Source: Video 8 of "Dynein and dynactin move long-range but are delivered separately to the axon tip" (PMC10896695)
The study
The authors use human stem cells that become excitatory cortical neurons (iNeurons) when NGN2 is switched on, tag dynein, its cofactor dynactin and the regulators LIS1 and NDEL1 at their own genes, and film them live in axons grown through microfluidic grooves.

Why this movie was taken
It is one of a set comparing these proteins in axons when dye is given at the cell-body side. The neurons (21-23 days after induction, from human embryonic stem cells) carry homozygous Halo-NDEL1. HaloTag ligand JFX 554 (200 nM) was added to the somatodendritic compartment, and the axonal compartment was imaged by HILO (inclined-sheet) illumination. The single channel, shown in an orange-yellow colour scale, reports labelled NDEL1. One panel; 2 frames per second, 30 ms exposure; 361 frames, so about 3 min if none were dropped. No clock is printed. Scale bar 10 µm. Which end of the frame is nearer the cell bodies is not stated.

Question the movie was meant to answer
How does labelled NDEL1 behave in the axon, and if any spots move, in which direction, how fast and how continuously?

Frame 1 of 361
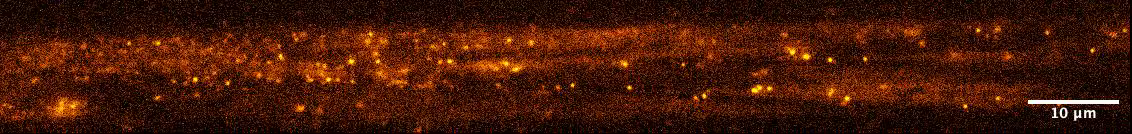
This is a bundle of human cortical axons in a microfluidic groove, seen through endogenous NDEL1. In axons, microtubules point mostly plus-end outward, so kinesins carry cargo toward the tip and dynein carries it home. Dynein made in the cell body must therefore first be delivered outward. Work with purified proteins indicates that NDEL1 binds dynein's intermediate chain and LIS1, recruiting LIS1 to help open autoinhibited dynein, yet it can also compete with dynactin for the intermediate chain. Whether NDEL1 stays with moving dynein or acts only briefly is thus a real question.

Because dye was given on the cell-body side, the labelled NDEL1 here should mostly have been tagged there and travelled into the axon, favouring detection of outbound protein; some dye leakage or returning molecules cannot be excluded.

At this moment NDEL1 occupies two apparent pools: a haze drawn out along the axons, probably soluble or fast-diffusing protein blurred during exposure, and discrete puncta of unequal brightness, which may be single molecules, multimers or several copies on one cargo. Fine puncta crowd one stretch, while bright ones are more widely spaced elsewhere; overlapping axons could contribute. One still frame cannot separate moving from anchored spots, and the cell-body direction is unstated.

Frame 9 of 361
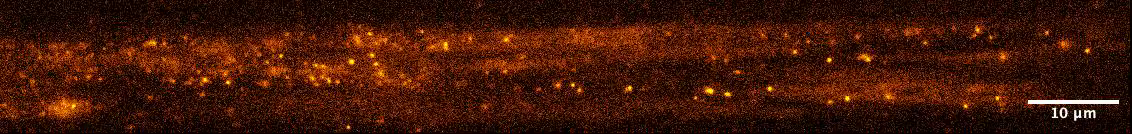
NDEL1 separates into at least three behaviours within these 4 s, and most of its bright puncta are not travelling. Many along the sparser stretch, and one in the crowded stretch, hold position, consistent with attachment to a microtubule, membrane or stalled cargo, though NDEL1 alone cannot identify the anchor.

One bright punctum instead appears to creep about 2.5 µm toward the scale-bar end, roughly 0.6 µm/s on average with a brief halt. That is compatible with motor-driven transport, probably kinesin if that end is distal, but the link between the first frames is uncertain and the axon's polarity unknown.

Beside it, a second bright NDEL1 signal shifts by several micrometres, reverses, and once smears out along the axon during a single exposure. If this is one particle, its reversals suit rapid diffusion along the axon better than processive walking. Many dim spots also fail to persist between frames, supporting a large soluble, fast-diffusing pool.

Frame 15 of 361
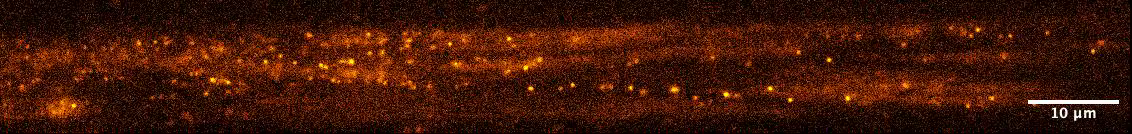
NDEL1 keeps its mixed behaviour, and the clearest change over these 3 s argues for diffusion in its most mobile bright punctum. This one, noted earlier for reversing, sweeps about 6 µm toward the scale-bar end over 1.5 s, then returns by similar distances, covering nearly 5 µm in the last half second. If it is a single particle, that is too fast for typical dynein or kinesin walking and fits bursts of free movement confined by the axon's narrow tube.

Its neighbour, which I had read as creeping, now holds within a fraction of a micrometre, so any motor-driven run has paused or that motion was a brief slide.

A better transport candidate appears mid-bundle: an NDEL1 punctum advances about 1.4 µm toward the scale-bar end over 1.5 s, nearly 1 µm/s, without reversing. That pace suits kinesin or dynein, but the run is short. Several bright puncta stay fixed, probably anchored or on stalled cargo.

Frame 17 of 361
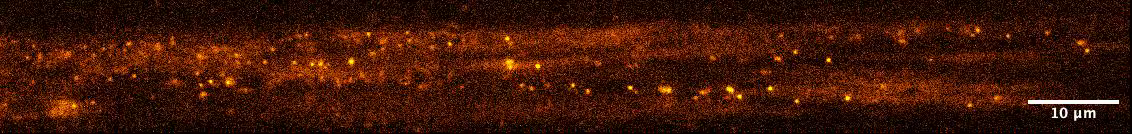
NDEL1 now gives its most convincing candidate for motor-driven movement. The mid-bundle punctum flagged earlier advances about 0.6 µm toward the scale-bar end in each of the two half-second steps, extending its run to roughly 2.5 µm over 2.5 s without reversing. Such even steps, a little over 1 µm/s, suit a microtubule motor better than free diffusion. If that end is distal, NDEL1 is probably riding with kinesin; otherwise dynein is the likelier carrier.

Just behind it, a bright, blurred NDEL1 signal appears and shifts about 1.3 µm the same way. It has no clear predecessor, so it more likely diffused in than walked.

In the sparser row, the bright mobile signal jumps about 4 µm if it is one particle, again too fast for walking. Its neighbour, which had held still, slips about 1 µm and slows, so it was not permanently anchored. Several other bright puncta keep their places, so binding and free movement coexist.

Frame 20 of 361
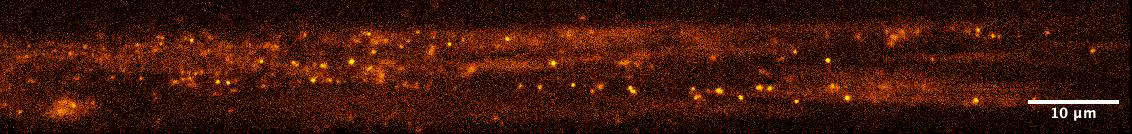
NDEL1's best transport candidate pauses, then runs on. The mid-bundle punctum holds still for the first half second, then advances about 0.9 and 0.8 µm toward the scale-bar end, bringing the run to roughly 4 µm over 4 s with no reversal. Its moving phase, about 1.7 µm/s, is faster than before but still within the range of fast axonal motors, so go-and-pause motor transport remains likelier than diffusion. NDEL1 may be bound to the motor complex or riding on a shared cargo; with axon polarity unknown, kinesin and dynein both remain possible.

The blurred NDEL1 signal behind it, if one particle, jumps back nearly 5 µm, shifts about 1 µm forward, then blurs and dims. That supports diffusion.

In the sparser row, the mobile NDEL1 signal makes uneven steps of about 1, 4 and 1 µm, again diffusion-like despite its net drift, while several neighbours stay fixed, as does the bright punctum in the crowded stretch, consistent with stable anchoring over this interval.

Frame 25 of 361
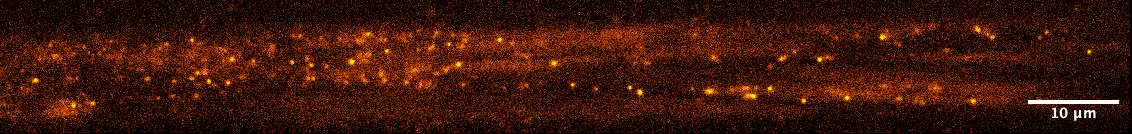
NDEL1's best transport candidate now docks, while other puncta carry on moving the same way. The mid-bundle punctum, which had run about 4 µm toward the scale-bar end, stops and keeps its place within a fraction of a micrometre for all 2.5 s. A run that ends in firm holding suggests a motor complex or cargo stalling at, or handing NDEL1 to, a fixed site, though which site is unknown.

Near the scale bar, a dim NDEL1 punctum advances about 3.7 µm in these 2.5 s, roughly 1.5 µm/s in small, near-even steps with no reversal, which suits a microtubule motor. At the far end of the crowded stretch another covers about 2 µm in 1.5 s, and near the boundary with the clearer axon a third creeps about 1.3 µm over 2 s and slows. All three head toward the scale-bar end.

A blurred NDEL1 signal mid-bundle appears at positions 3 to 10 µm apart, alternating in direction. If it is one particle, that is diffusion; otherwise molecules are exchanging through the focal sheet. Sparser-row signals also smear and hop beside fixed neighbours.

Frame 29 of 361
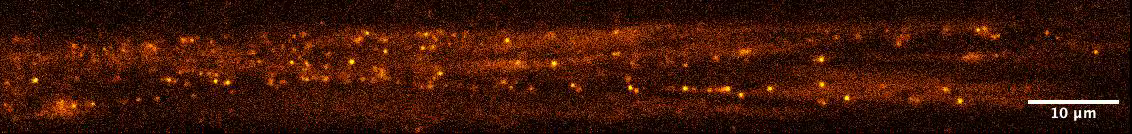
NDEL1 keeps moving toward the scale-bar end in several small, steady runs within these 2 s. Near the scale bar, the dim punctum already under way advances another 3.3 µm or so, about 1.6 µm/s, and a second, in the lane above, passes a fixed NDEL1 punctum and gains about 2 µm. At the far end of the crowded stretch a third covers about 3 µm at 1.5 µm/s. None reverses, so motor transport explains them better than diffusion, and passing a fixed neighbour shows that the anchor does not block the route.

Two neighbouring NDEL1 signals in the sparser row behave differently: one takes two steps of about 1.4 µm away from the scale-bar end, then returns by a similar distance, while the other slips back nearly 2 µm and recovers slightly. Such reversals suit constrained diffusion or weak, intermittent binding.

Mid-bundle, a blurred signal jumps about 4 µm back, then 7 and 2 µm forward, so diffusion or exchange of molecules is likely. At least four bright puncta stay fixed, including the one that docked mid-bundle.

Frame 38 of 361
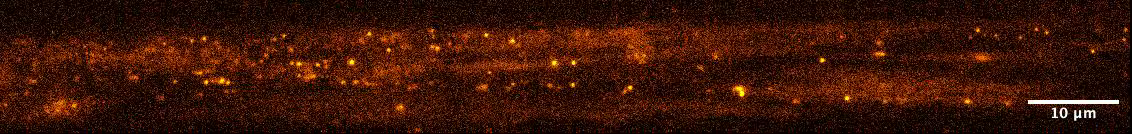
NDEL1 makes several directed runs at once over these 4.5 s, all toward the scale-bar end. Near that end, the punctum that passed a fixed neighbour advances about 7 µm in even steps, 1.6 µm/s, without reversing. Mid-bundle, another creeps at first, then quickens to about 1.5 µm/s and covers 5 µm. Along the upper edge a third sets off from beside a fixed punctum and gains roughly 3 µm in the last 2.5 s. Several particles sharing one direction fit motor transport far better than diffusion, with kinesin favoured only if that end is distal.

Bound NDEL1 also changes. In the sparser row, one punctum holds still for about 3 s, then drops abruptly to well under half its brightness, leaving a faint spot. That could be loss or bleaching of some of several NDEL1 copies sharing the site. Nearby, a mobile signal moves back and forth, and by the end two signals sit together as one brighter spot, through chance overlap or shared binding.

The brighter punctum nearest the scale-bar end only drifts forward and back by about 1 µm, suggesting loose tethering, while others stay fixed.

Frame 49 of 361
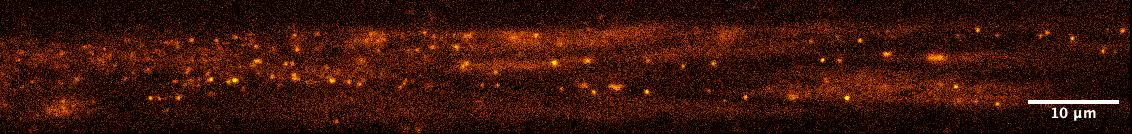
NDEL1 continues its directed runs toward the scale-bar end, and one is now long enough to show how such a run proceeds. The upper-edge punctum that had just set off advances about 5 µm in the first 3.5 s, speeding up from roughly 0.9 to 1.8 µm/s without a reversal. It then nearly stops for a second and creeps on about 0.6 µm. Along the lower edge of the crowded stretch a second punctum covers about 5 µm in 5 s, and in the clear axon a third gains about 2.5 µm in the last 2 s, at 1.3 µm/s. Free diffusion would rarely produce such steady, shared progress, so NDEL1 is probably bound to a motor complex or shared cargo. Labelling from the cell-body side mildly favours outbound kinesin transport, but without axon polarity dynein remains possible.

In the sparser row, a bright NDEL1 signal appears in shifting positions, up to about 9 µm apart within a second. This suggests diffusion if it is one particle, or several molecules exchanging.

A new NDEL1 punctum near the scale bar appears and holds its place for the last 2 s, consistent with capture from the mobile pool, while at least four others stay fixed throughout.

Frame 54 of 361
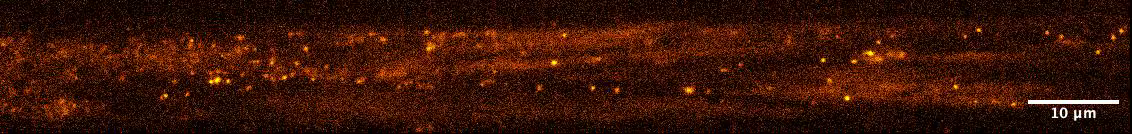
NDEL1 now makes several directed runs at once, all toward the scale-bar end, which strengthens the case for motor transport. At that end, one punctum takes nearly even half-second steps, covering about 4.6 µm in 2.5 s (1.8 µm/s) without reversing and passing an NDEL1 punctum that stays almost still. Along the upper edge, another, plausibly the earlier long runner, scarcely moves at first, then advances about 3 µm. A third creeps about 1.75 µm. Random diffusion would not readily align all three. With labelling from the cell-body side, the shared direction modestly favours outward delivery by kinesin, but dynein remains possible until polarity is known. The differing speeds could reflect different motors, cargo loads or interruptions.

Elsewhere a blurred NDEL1 signal alternates over 6 to 8 µm per half second, indicating diffusion if it is one particle. In the sparser row another slows and sharpens, consistent with capture. At least five puncta stay fixed beside them.

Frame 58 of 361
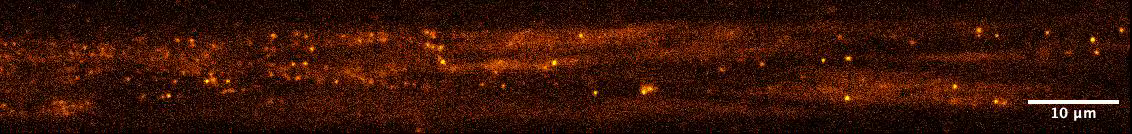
NDEL1 keeps moving in interrupted, directed runs toward the scale-bar end. The upper-edge punctum advances another 1.8 µm in 2 s (0.9 µm/s) without reversing, extending its previous run. Near the scale bar, another takes half-second steps of about 1.0, 1.1, 0.2 and 1.2 µm, so a brief pause interrupts a pace near 2 µm/s. Such go-pause-go movement suits a motor complex or shared cargo that stalls without losing its direction, again modestly favouring outbound kinesin while polarity remains unknown.

One NDEL1 punctum near the lower edge may instead shift about 1.9 µm the opposite way, but a dim neighbour makes that link uncertain.

In the sparser row, NDEL1 moves almost 3 µm in 1 s, then stops abruptly, consistent with capture; fast transport or diffusion could have brought it there. The blurred signal beyond moves out by nearly 4 µm, then back about 8 µm, supporting diffusion if one particle, and finishes against the stopped punctum. At least five others stay anchored.

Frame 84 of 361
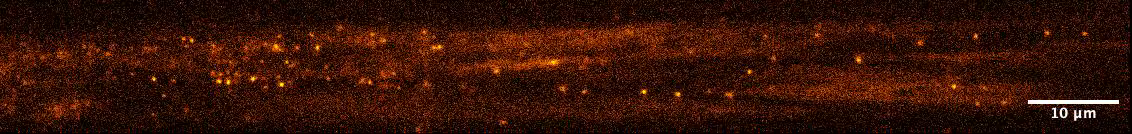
NDEL1 now shows its longest directed run, which argues that it can stay with moving cargo or a motor complex rather than only touching it briefly. Along the lower edge of the crowded stretch, one punctum advances about 12.5 µm toward the scale-bar end in 13 s. It starts near 0.4 µm/s, then keeps to roughly 0.8-1.4 µm/s with no reversal seen at this sampling. Diffusion would hardly produce such regular progress. A second, dimmer punctum mid-bundle plausibly moves about 5 µm the same way in the last 4.5 s, at a similar pace. The repeated direction fits outbound delivery from the labelled side, probably by kinesin, though dynein is still possible.

Capture also proves durable: the NDEL1 punctum that stopped abruptly in the sparser row holds its place for all 13 s. Anchoring nevertheless ends for others. One long-fixed neighbour disappears in the last 2 s, through bleaching, release or loss of focus.

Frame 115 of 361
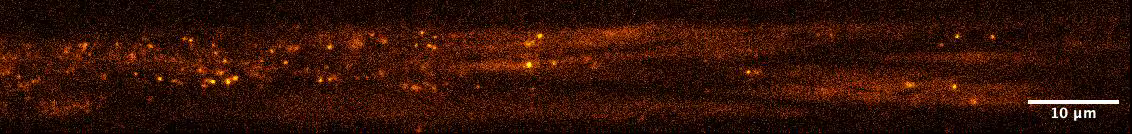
NDEL1 now makes at least four sustained runs toward the scale-bar end, the strongest sign so far that some of it rides with a processive motor or its cargo. Along the lower edge of the crowded stretch, continuing the last long run, a punctum advances about 16 µm in 15 s, close to 1.1 µm/s. Mid-bundle, another covers about 17 µm in 15 s, pausing for only a second or so. A third, along the upper side, pauses for about 4 s and then runs on, gaining about 17 µm in all. A fourth enters the field at its far end and travels about 16 µm in 14.5 s, with a 3 s pause. Starting again in the same direction after each pause suits cargo that stalls without losing its motor. The shared direction still favours kinesin-driven outward delivery, and in mouse axons dynein moved outward at about 1 µm/s in a kinesin-1-dependent way (PMC4893161).

Anchoring ends for some. Within the first 2 s two bright puncta of the sparser stretch vanish, each in a single step and at slightly different moments, while others there stay bright or fade slowly. Bleaching or release explains this better than loss of focus.

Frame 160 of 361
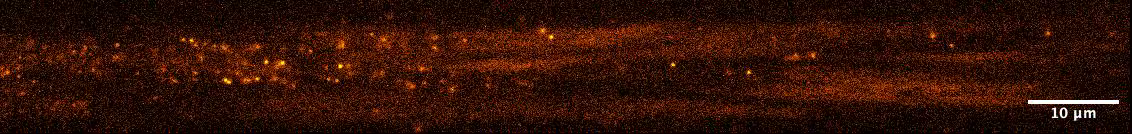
NDEL1 goes on travelling toward the scale-bar end, with several long runs in the first 18 s. Mid-bundle, the punctum already running adds about 10 µm in 8 s at 1.3 µm/s. Along the upper side another covers about 13 µm in 8 s, 1.6 µm/s. Behind it, the particle that entered the field earlier gains about 11 µm, halts for 4 s and runs a further 7 µm. Along the lower edge of the crowded stretch a punctum advances about 13 µm in 12.5 s, and in the middle of that stretch one covers nearly 10 µm in 8 s, slows over the next 6 s and stops. With no comparable run the other way, this strengthens directed delivery, probably by kinesin if that end is distal.

Anchoring continues alongside. An isolated punctum partway toward the scale bar, and at least two near the boundary of the crowded stretch, keep their places for all 22.5 s, probably on microtubules, membrane or stalled cargo. A bright NDEL1 punctum appears in the clear axon between these groups and holds for about the last 10 s, consistent with capture from the mobile pool. Near the scale bar, another stays fixed for about 15 s, then fades.

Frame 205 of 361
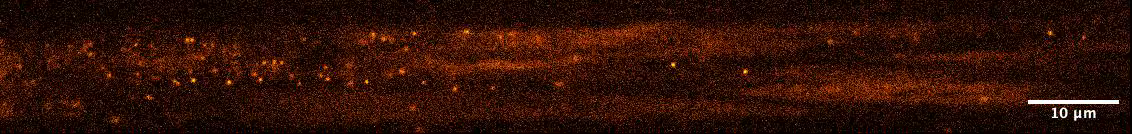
NDEL1 now travels less often, but directed runs toward the scale-bar end continue. In the upper axon a dim punctum advances about 10 µm in 11 s, near 1 µm/s. Along the upper side mid-bundle another creeps about 4 µm in 6 s and then stays put, again ending a run in holding. In the crowded stretch a dim punctum covers about 7.6 µm in 5.5 s, 1.4 µm/s. These are fainter than the earlier runs, so each is less secure, but the shared direction still favours kinesin if that end is distal.

Binding sites differ greatly in lifetime. The isolated punctum partway toward the scale bar has now kept essentially the same place for about 73 s, slipping less than 0.5 µm, while the one captured in clear axon has lasted about 32 s. Such long attachments suit microtubules, membrane or stalled cargo. Near the scale bar one NDEL1 punctum stays fixed for all 22.5 s, whereas a bright mid-bundle punctum is lost within about 6 s, through release, bleaching or loss of focus.

Between these sites, elongated NDEL1 smears come and go, consistent with a soluble pool diffusing along the axon.

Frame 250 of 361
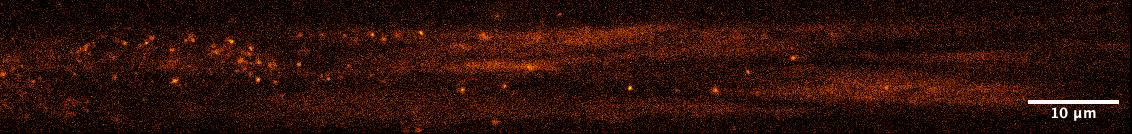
NDEL1 continues to turn over at its binding sites, and directed runs become short. The isolated punctum partway toward the scale bar has now kept its place for about 95 s, but it dims to about half within the first 5-6 s and then persists faintly. That would fit several NDEL1 copies on one anchor, with some bleaching or leaving. Its longer-captured neighbour is gone by 9 s, in a single step.

Nearby, one new NDEL1 punctum appears about 9 s into the interval and holds to the end, consistent with capture from the mobile pool. A brighter one jitters, moves about 2 µm, pauses for 1.5 s and then goes on about 2.5 µm toward the scale-bar end before it is lost, so go-pause-go transport is likely, though the run is brief. In the crowded stretch another gains about 2.5 µm in the last 1.5 s.

One crowded-stretch punctum instead creeps about 3 µm away from the scale-bar end over 6 s, near 0.5 µm/s. That is slow for a free dynein run and could be tethered drift. Others there stay fixed, one slipping about 0.8 µm before holding again. Kinesin delivery gains only a little support.

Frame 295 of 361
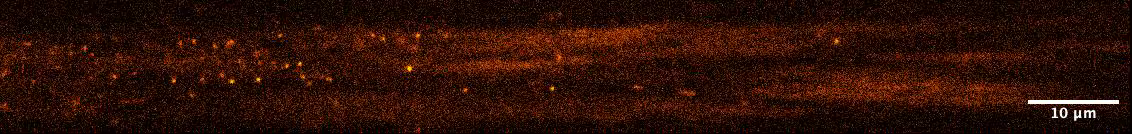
NDEL1 resumes long directed movement toward the scale-bar end. Along the upper edge of the crowded stretch one punctum advances about 13 µm in 11 s at 1.2-1.3 µm/s without a clear reversal, gains another 3 µm with pauses, then nearly stops. Farther along, in the upper lane, a bright arrival covers about 7 µm in 3.5 s, 1.9 µm/s, then halts and holds for several seconds. In the clear axon a dim punctum first slips back about 1-2 µm, then advances about 5 µm in 3 s before hovering. Near the boundary of the crowded stretch another holds, then moves about 2 µm. Runs that pause or end in holding fit motor-carried NDEL1 reaching a stall or a binding site; the shared direction keeps kinesin favoured.

Anchoring persists alongside. NDEL1 keeps at least three places along the upper edge and two in the crowded stretch for all 22.5 s. One bright punctum in clear axon holds for about 20 s, then is lost in a single step, through bleaching or release.

Along the crowded stretch's lower edge, bright NDEL1 alternates between places a few micrometres apart, one beside a fixed punctum. That suits diffusion with brief capture, or different molecules.

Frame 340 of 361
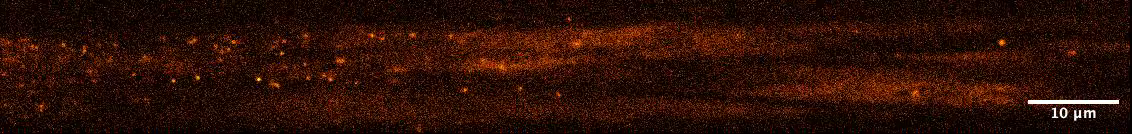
NDEL1 now moves away from the scale-bar end as well as toward it. Mid-bundle, a bright punctum retreats about 3.8 µm in 5.5 s, close to 0.7 µm/s and without a clear reversal, then wavers within about 1 µm for 7 s and disappears. In the clear axon below, another goes back about 10 µm in 6 s, averaging 1.6 µm/s, with at least one step forward and a second signal nearby. Dynein could drive both, and the first is the clearest opposite run so far, but it is short and the second may be diffusion or a changed identity.

Forward movement also persists: along the upper side of the crowded stretch a punctum advances about 5 µm in 9 s.

In the upper axon near the scale-bar end, bright NDEL1 behaves differently. It jitters in place, shifts about 7 µm toward that end within 1.5 s, then jumps up to 3 µm per half second in both directions. If it is one particle, its net advance is diffusion rather than a motor run.

An isolated punctum in clear axon, and several upper-edge and crowded-stretch neighbours, stay anchored throughout.

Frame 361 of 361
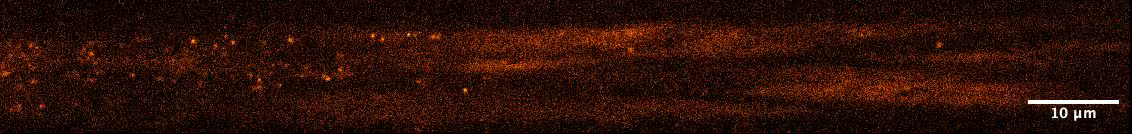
NDEL1 ends the movie mostly anchored or diffusing, with no sustained run toward the scale-bar end in these 10.5 s. In a previously empty stretch of axon it appears as a bright spot beside a streak about 3 µm long; 1.5 s later a shorter streak lies nearby, then nothing. A streak that long within a 30 ms exposure means movement far faster than walking, so this is probably soluble protein passing through.

The upper-axon signal near the scale bar moves back about 4 µm in 3.5 s, roughly 1.1 µm/s and in fairly even steps, completing about 8 µm in 6 s since it turned. A dynein-driven run is plausible, but the same signal had just been jumping both ways and does so again afterwards, so diffusion is not excluded. A brighter NDEL1 signal in the neighbouring lane moves back about 11 µm in 1.5 s if one particle, too fast for dynein. A dim crowded-stretch punctum drifts about 4 µm the same way over 7 s, weakly tracked.

One NDEL1 punctum mid-bundle holds for the last 7 s, consistent with capture, and the isolated punctum and upper-edge pair remain fixed. Overall, the earlier long runs support motor-linked NDEL1, with the driving motor not identified by this single channel.

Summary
In these axons, NDEL1 binds dynein and LIS1 and so can influence when dynein moves. Over about 3 min it behaves as three coexisting pools. A soluble pool forms a haze along the axons, with smears and jumps of several micrometres between frames. An anchored pool holds position for seconds to the whole movie, probably on microtubules, membrane or stalled cargo. A smaller third pool makes directed runs, nearly all toward the scale-bar end. One mid-bundle punctum runs about 5.5 µm in the first 10 s, stops, and then stays bound for about 55 s. Several puncta run at once from about 10 s, and the longest runs fall between about 16 and 75 s. Between 38 and 44 s several fixed puncta in the sparser stretch vanish one by one, each in a single step. Directed runs become rarer after about 75 s, with a fresh long one at 125-141 s. After 150 s some movement goes the other way. By 180 s far fewer bright puncta remain, especially outside the crowded stretch, while haze persists at about 70-85% of its starting brightness.

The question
Most NDEL1 puncta are anchored or diffusing, but a minority move directionally and continuously. Followed at every frame, the best runs are about 14 µm in 14.5 s (frames 33-62), 35 µm in 38 s along the lower edge (39-116), 28 µm in 23.5 s (85-132), 28 µm in 22 s (86-131) and up to 37 µm in 29 s (73-131). Speeds are mostly 1.0-1.6 µm/s, reaching about 2 µm/s, with pauses of 1-4 s after which the same direction resumes. Automatic linking found about 30 steady runs toward the scale-bar end and 3 away, against none or one in time-scrambled frames; it misses dim or irregular runs. The clearest opposite movements come late: 3.8 µm in 5.5 s (300-311) and about 8 µm in 6 s (336-348). Polarity is not stated for this film, but in companion films labelled retrograde (dynactin, LIS1, NDEL1) long runs go away from the scale-bar end, and in the one labelled anterograde (LIS1) they go toward it. If the layout is the same here, NDEL1 labelled at the cell-body side is moving outward, probably with kinesin, at the roughly 1 µm/s reported for outward dynein in mouse axons (PMC4893161). No motor is imaged, so the carrier is inferred.

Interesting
1. NDEL1 binding lasts from a few seconds to the full 3 min, with anchored puncta beside mobile ones, and several runs end in holding. Distinct anchors, or different copy numbers per site, could explain this. The range is clear; its cause is not. Co-imaging with microtubules, membranes and dynein, plus bleaching-step counts, would test it.

2. Bright puncta are depleted while the haze dims only modestly. Bound NDEL1 may bleach, often in single steps, while unbleached soluble protein enters from outside the field; release could contribute. Loss of focus is less likely, because neighbours persist. The depletion is clear, the explanation moderately likely. Varying laser exposure, or imaging intermittently with focus lock, would separate these.

3. NDEL1 travels tens of micrometres here, whereas purified NDE1, its close relative, mostly leaves dynein as dynactin binds (PMC10632352). Outbound NDEL1 may ride with inactive dynein as kinesin's passenger, or on a vesicle. I am unsure which. Two-colour imaging with dynein, dynactin or vesicle markers, plus kinesin inhibition, would distinguish them.

